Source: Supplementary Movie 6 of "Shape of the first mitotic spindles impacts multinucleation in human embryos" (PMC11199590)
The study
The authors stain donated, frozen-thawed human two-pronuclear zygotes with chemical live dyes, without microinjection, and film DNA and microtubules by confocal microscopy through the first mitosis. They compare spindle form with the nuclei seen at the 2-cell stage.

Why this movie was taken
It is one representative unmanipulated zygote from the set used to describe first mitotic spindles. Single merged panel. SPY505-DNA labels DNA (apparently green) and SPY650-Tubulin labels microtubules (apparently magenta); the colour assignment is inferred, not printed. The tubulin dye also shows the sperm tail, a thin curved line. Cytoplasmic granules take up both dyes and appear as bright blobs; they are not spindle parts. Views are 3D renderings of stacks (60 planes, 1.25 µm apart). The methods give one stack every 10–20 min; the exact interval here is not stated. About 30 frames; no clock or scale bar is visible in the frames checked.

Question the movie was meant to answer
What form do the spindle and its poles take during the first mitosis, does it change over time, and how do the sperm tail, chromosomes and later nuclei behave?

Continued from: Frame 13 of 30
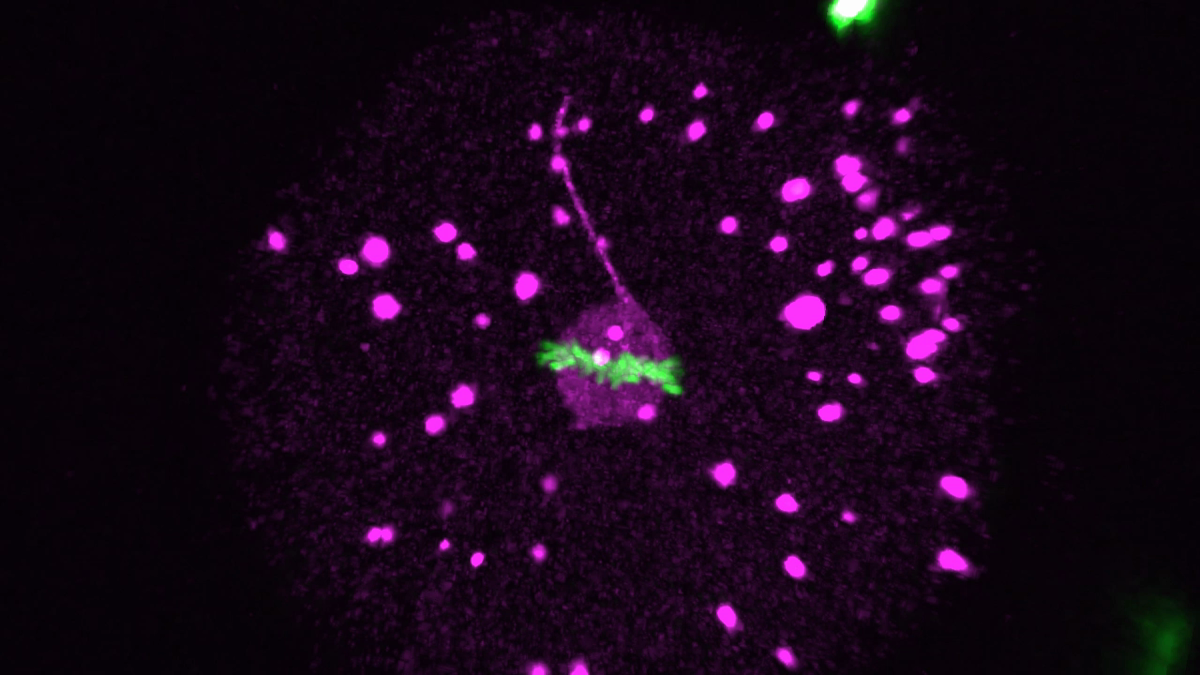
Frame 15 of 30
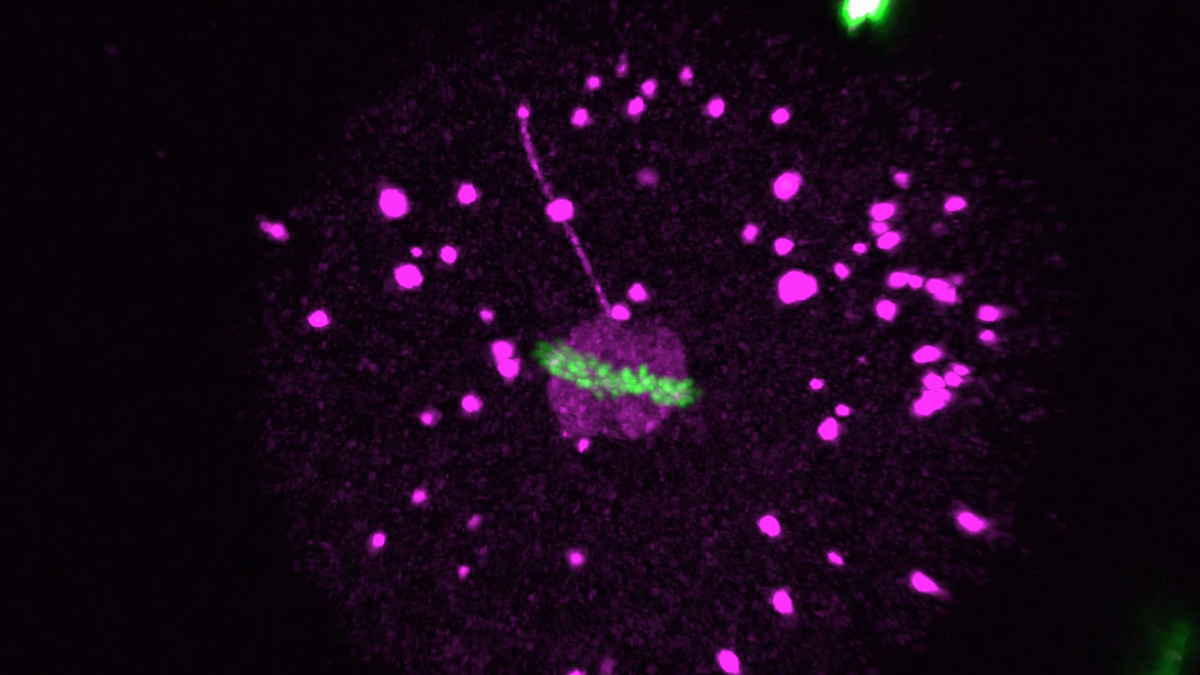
The zygote is still holding metaphase, but its spindle is becoming wider. Across the equator the tubulin barrel has broadened by about a sixth while its length and the zygote's outline stay nearly the same, leaving a squat barrel little longer than it is wide. Microtubules near the ends are probably spreading sideways rather than being gathered into poles, although an uneven spindle turning about its own axis could add to the effect.

The chromosomes remain in one band, which has lengthened somewhat across the spindle. The plate's edges are more even and the ragged poleward arms less prominent, so alignment may be improving. Chromosomes at both ends still reach past the microtubules.

The straight-sided taper beside the sperm tail has gone again, leaving a broad dome, while the opposite end stays wide and flattened with only a slight corner. Pole defocusing therefore seems to be increasing, and there are still no visible asters. The tail keeps its place at the same pole, although a granule now covers the contact, so any small change in attachment there cannot be judged.

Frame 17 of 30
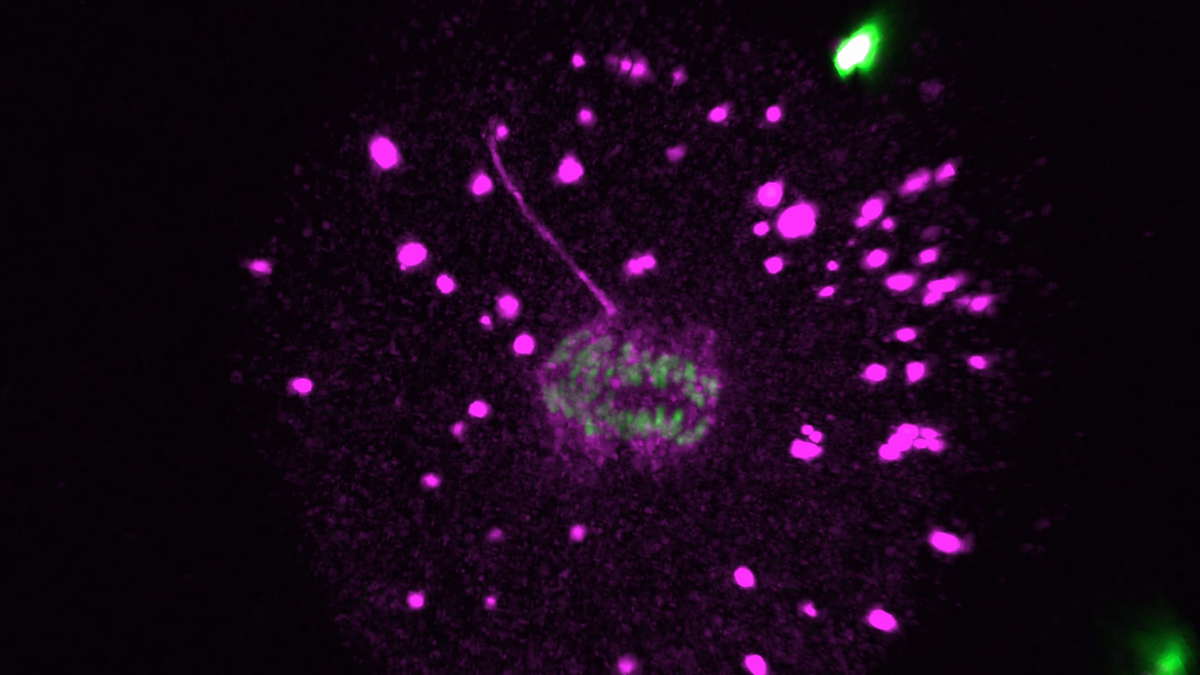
The zygote's spindle reaches its broadest form just before the zygote enters anaphase. In the frame before this one the barrel has become slightly wider than it is long, both ends are nearly flat, and its microtubules almost reach the edges of a plate that they had fallen short of. One end of that plate is fanned into two layers, either a tilted view of the disc or chromosomes beginning to loosen. The chromosomes then divide into two facing sets of separate, rod-like bodies with a clear central gap. Separase has presumably cleaved cohesin so that sister chromatids can move apart.

The sets bend toward each other at both ends, almost closing a loop. Peripheral chromosomes may be lagging, as might be expected at the edges of so wide a plate, but an oblique view of two discs could look similar, so missegregation cannot be inferred.

Tubulin is somewhat fainter and forms a ragged fringe poleward of each set, suggesting microtubule reorganisation with little spindle elongation so far. Neither pole has focused, and no asters are visible. The sperm tail's tip, now unobscured, still meets the edge of the same pole, so that association has lasted into anaphase.

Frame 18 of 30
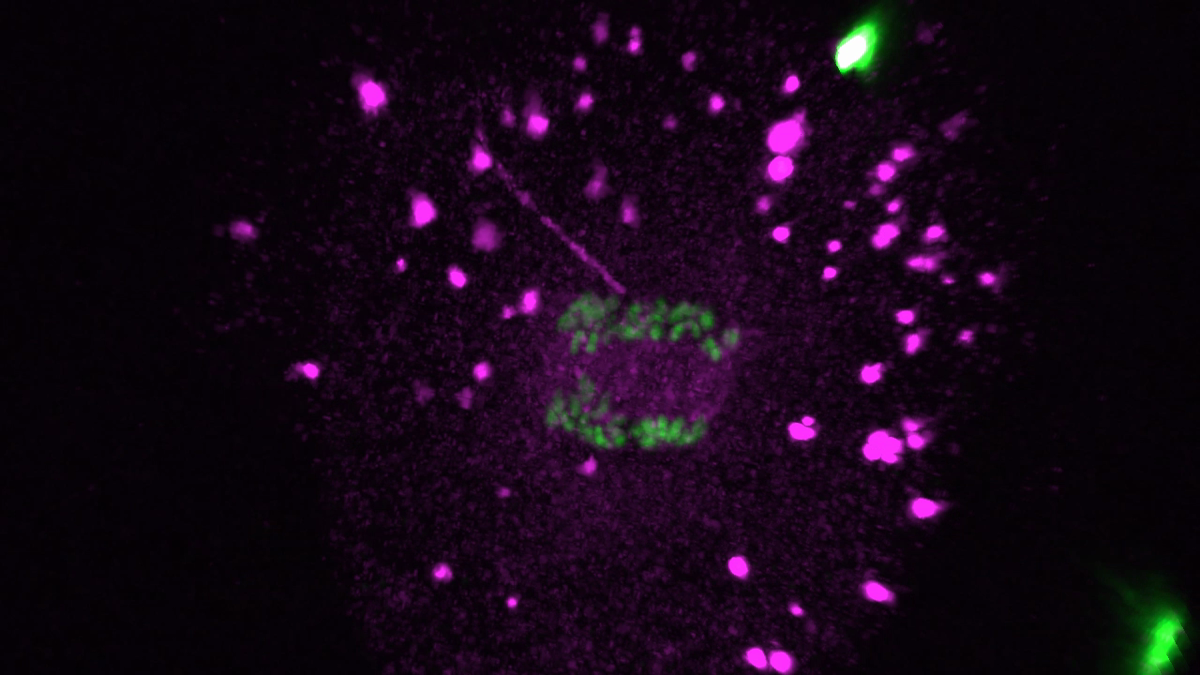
The zygote has pulled its sister chromosome sets well apart, more than doubling the distance between them. The sets now sit about where the blunt spindle ends were, and the poleward tubulin fringe has almost gone. This suggests that much of the movement came from shortening kinetochore fibres (anaphase A) rather than spindle elongation, although the view has also shifted.

Tubulin now fills the space between the sets and bows outward at one side, as expected for a central spindle. In other cells, its overlapping microtubules help push the sets apart and position the cleavage furrow.

The near-closed loop has opened, so most peripheral chromosomes have separated. Some still trail inward at the edges of both sets, and a small group at one edge of the tail-side set stands slightly apart from its neighbours, but no continuous DNA bridge is visible. Each set remains a broad row rather than gathering to a point, matching the unfocused poles. The sperm tail's tip now lies close against one set, consistent with that set reaching its pole.

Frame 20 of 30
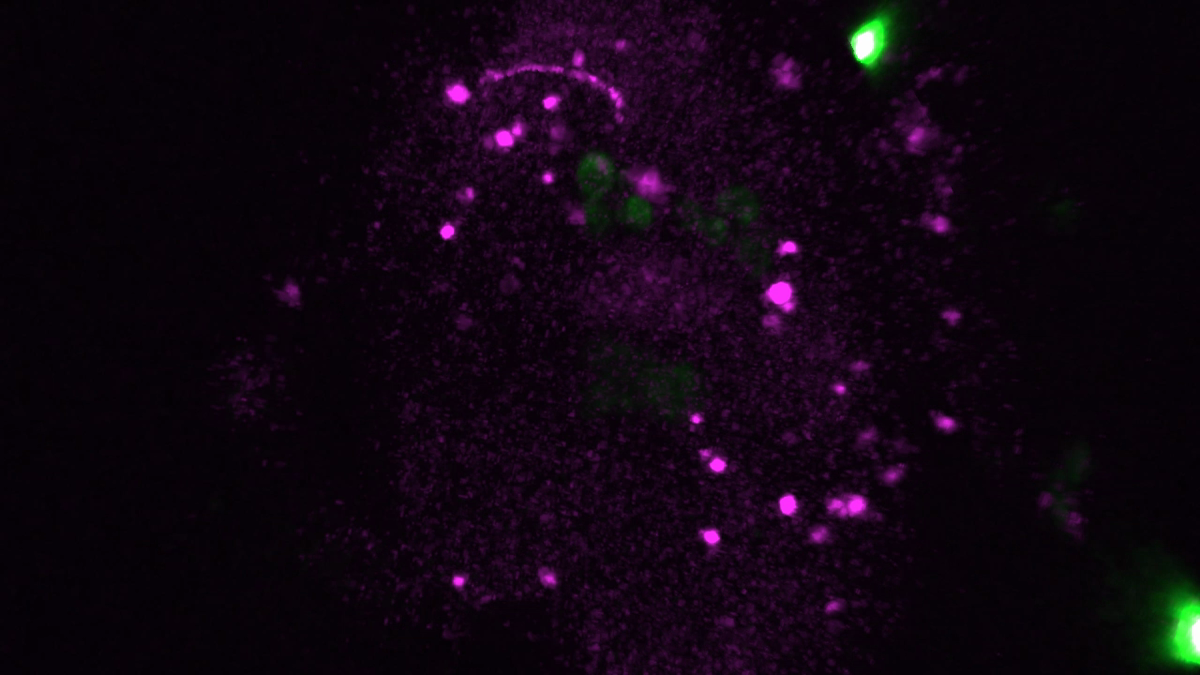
The zygote passes into telophase with both chromosome sets already broken into groups, and the set nearer the sperm tail rebuilds several small nuclei. First each broad row splits into clumps with gaps between them: about four in the tail-side set, including the small edge group, and two in the other. Then the tail-side clumps become separate rounded bodies in two clusters, some with a brighter rim. Nuclear envelopes are probably closing around groups that stayed apart, as a broad set from an unfocused pole might encourage. The other set becomes a faint, diffuse patch, so its nuclear number cannot be judged. Decondensation probably contributes to the dimming, but the granules and cytoplasmic tubulin dim too, so depth or dye loss must also play a part.

The sets continue to move apart while tubulin persists between them, consistent with midzone-driven elongation (anaphase B). The zygote also narrows at the level of the sets, stepping inward on one side, perhaps the first furrow. The sperm tail's tip separates from the DNA and its shaft becomes strongly curved, suggesting that its anchorage loosens as the pole disassembles, although the view has also shifted.

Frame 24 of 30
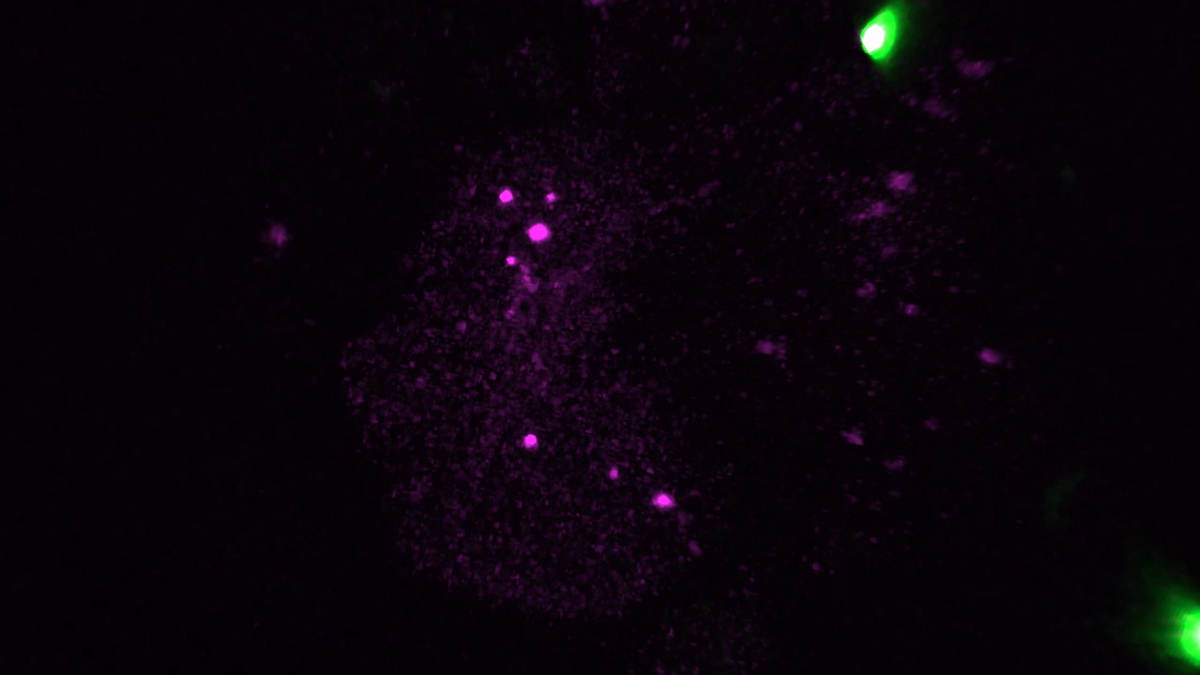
The zygote is now cleaving, and the daughter forming around the tail-side chromosomes is multinucleated. Those small bodies first swell: a large, mottled body, or two touching, appears with several smaller ones still apart, supporting separate nuclei decondensing within their own envelopes. At the same time the cell surface indents deeply, so the furrow is now plain. The cytoplasm then becomes a rounded mass with a deep side cleft and later a smaller lobe, which fits blastomere separation, though membrane blebbing or fragmentation could look similar.

Extracellular DNA stays in place while the cell shifts abruptly between views, so the embryo is probably moving or rolling and the daughters cannot be followed with certainty. Two faint DNA bodies remain in the rounded mass before the nuclei fade from view, more likely through depth and decondensation than loss.

A tubulin patch lies beside the nuclei on the side where the midzone was, persists, then drops out of view. It is probably the central spindle remnant: in other zygotes of this study the midzone compacts into a similar patch as the cell cleaves, and in one it ends up beside a daughter's nuclei. Only short possible pieces of sperm tail remain visible.

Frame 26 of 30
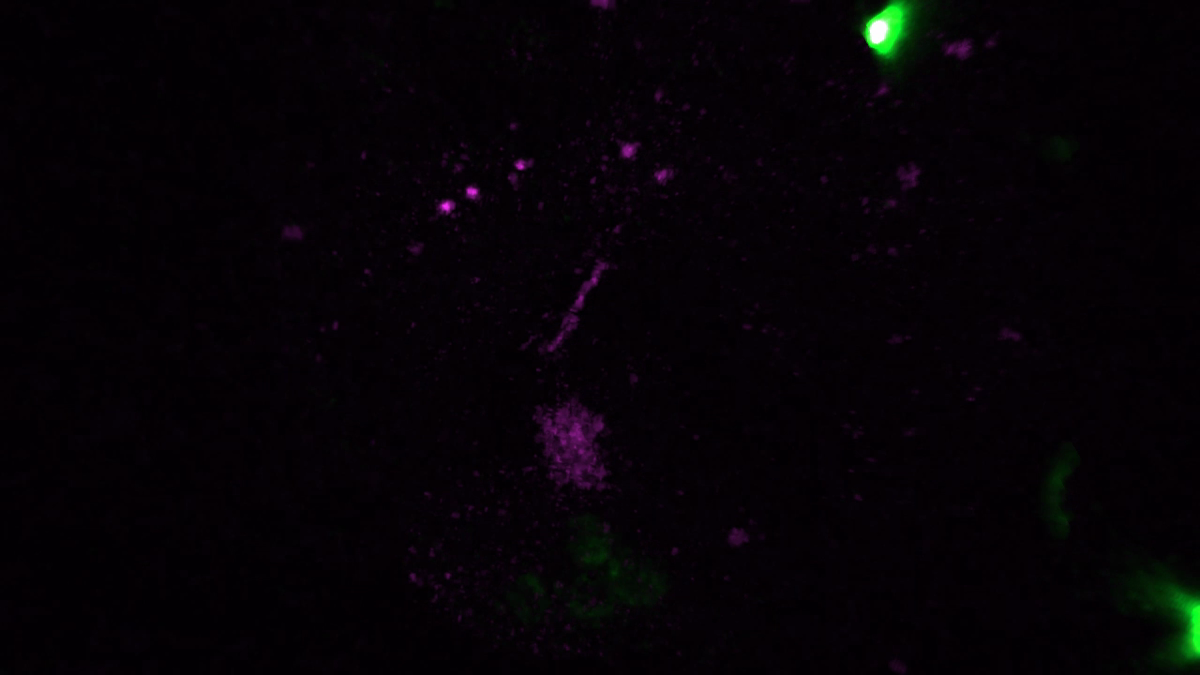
One daughter remains multinucleated after cleavage. At least three rounded SPY505-DNA bodies, some with brighter rims, reappear in a cluster, as expected for chromosome groups decondensing inside separate envelopes. They then look fainter and more overlapped, with perhaps four, so an exact count isn't possible, but there is no clear sign of merging into one nucleus. Their return shows that the earlier fading was largely a change of depth or view, not loss. The other daughter's nuclei are still not visible.

A dense tubulin patch beside these nuclei persists as a mesh without clear radiating fibres. It most resembles the compacted central spindle that other zygotes in this study keep beside or between their daughters, although an interphase array isn't excluded.

Beyond it, a bent tubulin filament becomes a nearly straight rod. This is probably the sperm tail, now away from the nuclei, because the patch already accounts for the midzone, although the dye cannot prove it. Without a clear cell boundary here, completed cytokinesis cannot be confirmed.

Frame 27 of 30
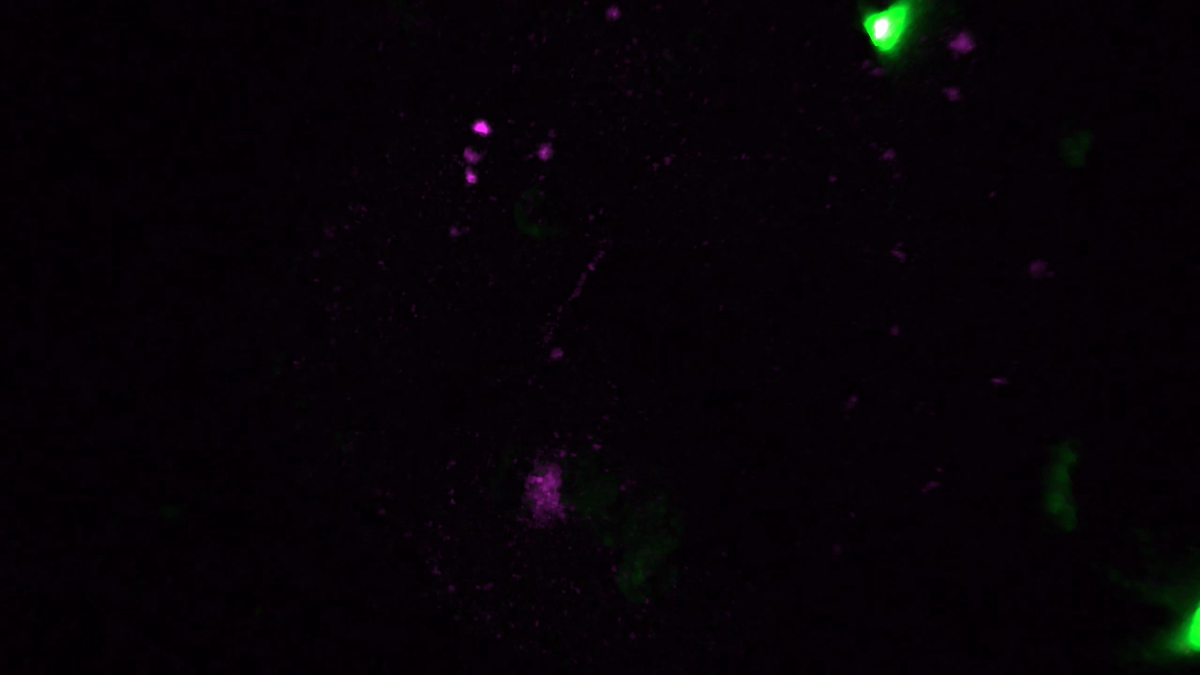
The second daughter probably now shows a nucleus. A faint, rounded SPY505-DNA body with a brighter rim on one side appears beyond the tubulin filament, on the far side from the multinucleated cluster, as expected for decondensed chromatin inside a new envelope. Only one body is visible there, but others could lie outside the rendered depth, so a single nucleus cannot be claimed. In the first daughter, the nuclei remain lobed and overlapping, with no clear merging. They now lie beside the tubulin patch rather than beyond it, which the turned view could explain.

The filament has become thin and beaded, and it lies between the two nuclear regions. The granules have dimmed as well, though less, so part of the change is lost signal and the rest could be a sperm tail tilting out of the imaged depth. Beading is therefore weak evidence that a microtubule bundle is coming apart. The tubulin patch is narrower but persists next to the nuclei, still without a radiating array, as expected of a shrinking central spindle remnant.

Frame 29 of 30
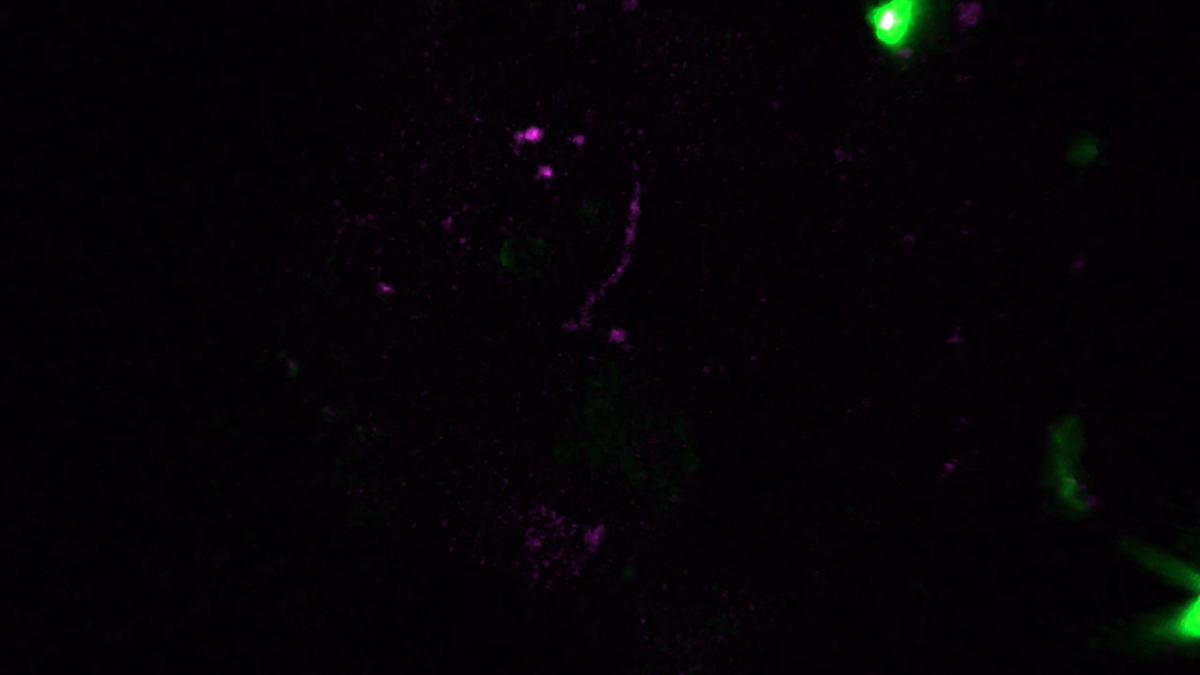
The second daughter is probably multinucleated too. One SPY505-DNA body first looks like an open ring, with a faint trace of DNA beside it on the side away from the filament. The ring then becomes the smaller, fainter body nearer the filament, while a larger, mottled, rounded nucleus stands where the trace had been. Two bodies keeping the same arrangement beside the filament are better explained by separate nuclei moving in and out of the imaged depth than by one nucleus shedding a micronucleus, although the early trace is weak. In the first daughter, two separate rounded bodies give way to one broad, lobed area. Nuclei overlapping in this view explain that better than fusion, and the diffuse texture fits interphase decondensation.

The tubulin filament is again long, continuous and gently curved, running beside the second daughter's nuclei toward the first daughter. Its return after looking beaded fits a stable sperm axoneme tilting in and out of view, though a midzone bundle isn't excluded.

The tubulin patch, by contrast, loosens from a compact mass into scattered spots on the far side of the first daughter's nuclei, suggesting a dispersing spindle remnant, although depth may contribute.

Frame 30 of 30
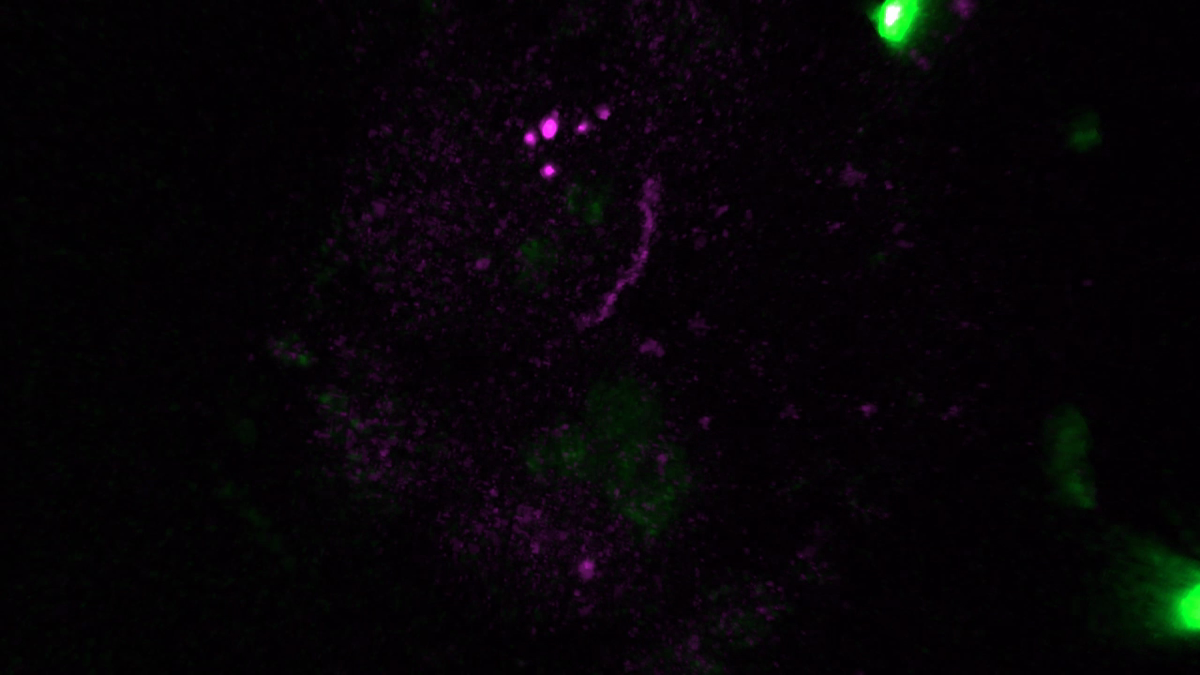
The embryo ends the movie with more than one nuclear body in at least one nuclear region and probably in both, so both daughters are probably multinucleated. In the second daughter, two SPY505-DNA bodies persist beside the filament at similar size and brightness, which argues against a granule or a passing view of one lobe. In the first, the broad area resolves into about three touching lobes, so nuclei pressed together remain likelier than fusion, though a single lobed nucleus isn't excluded.

The compact tubulin patch has not returned; a looser, denser region remains on that side of the first daughter's nuclei. Fine speckle now shows through the cytoplasm of both daughters, but nuclei, granules and filament all brighten in this frame, so the speckle need not come from the patch. No aster is visible. The filament keeps its length and curve, favouring a stable sperm axoneme. It lies beside the second daughter's nuclei, so my labelling of the first daughter as the sperm-tail side is uncertain after the embryo's roll.

Overall, a blunt spindle that grew broader before anaphase preceded scattered chromosome groups and multiple nuclei. In one zygote this suggests a link between them but cannot prove cause.

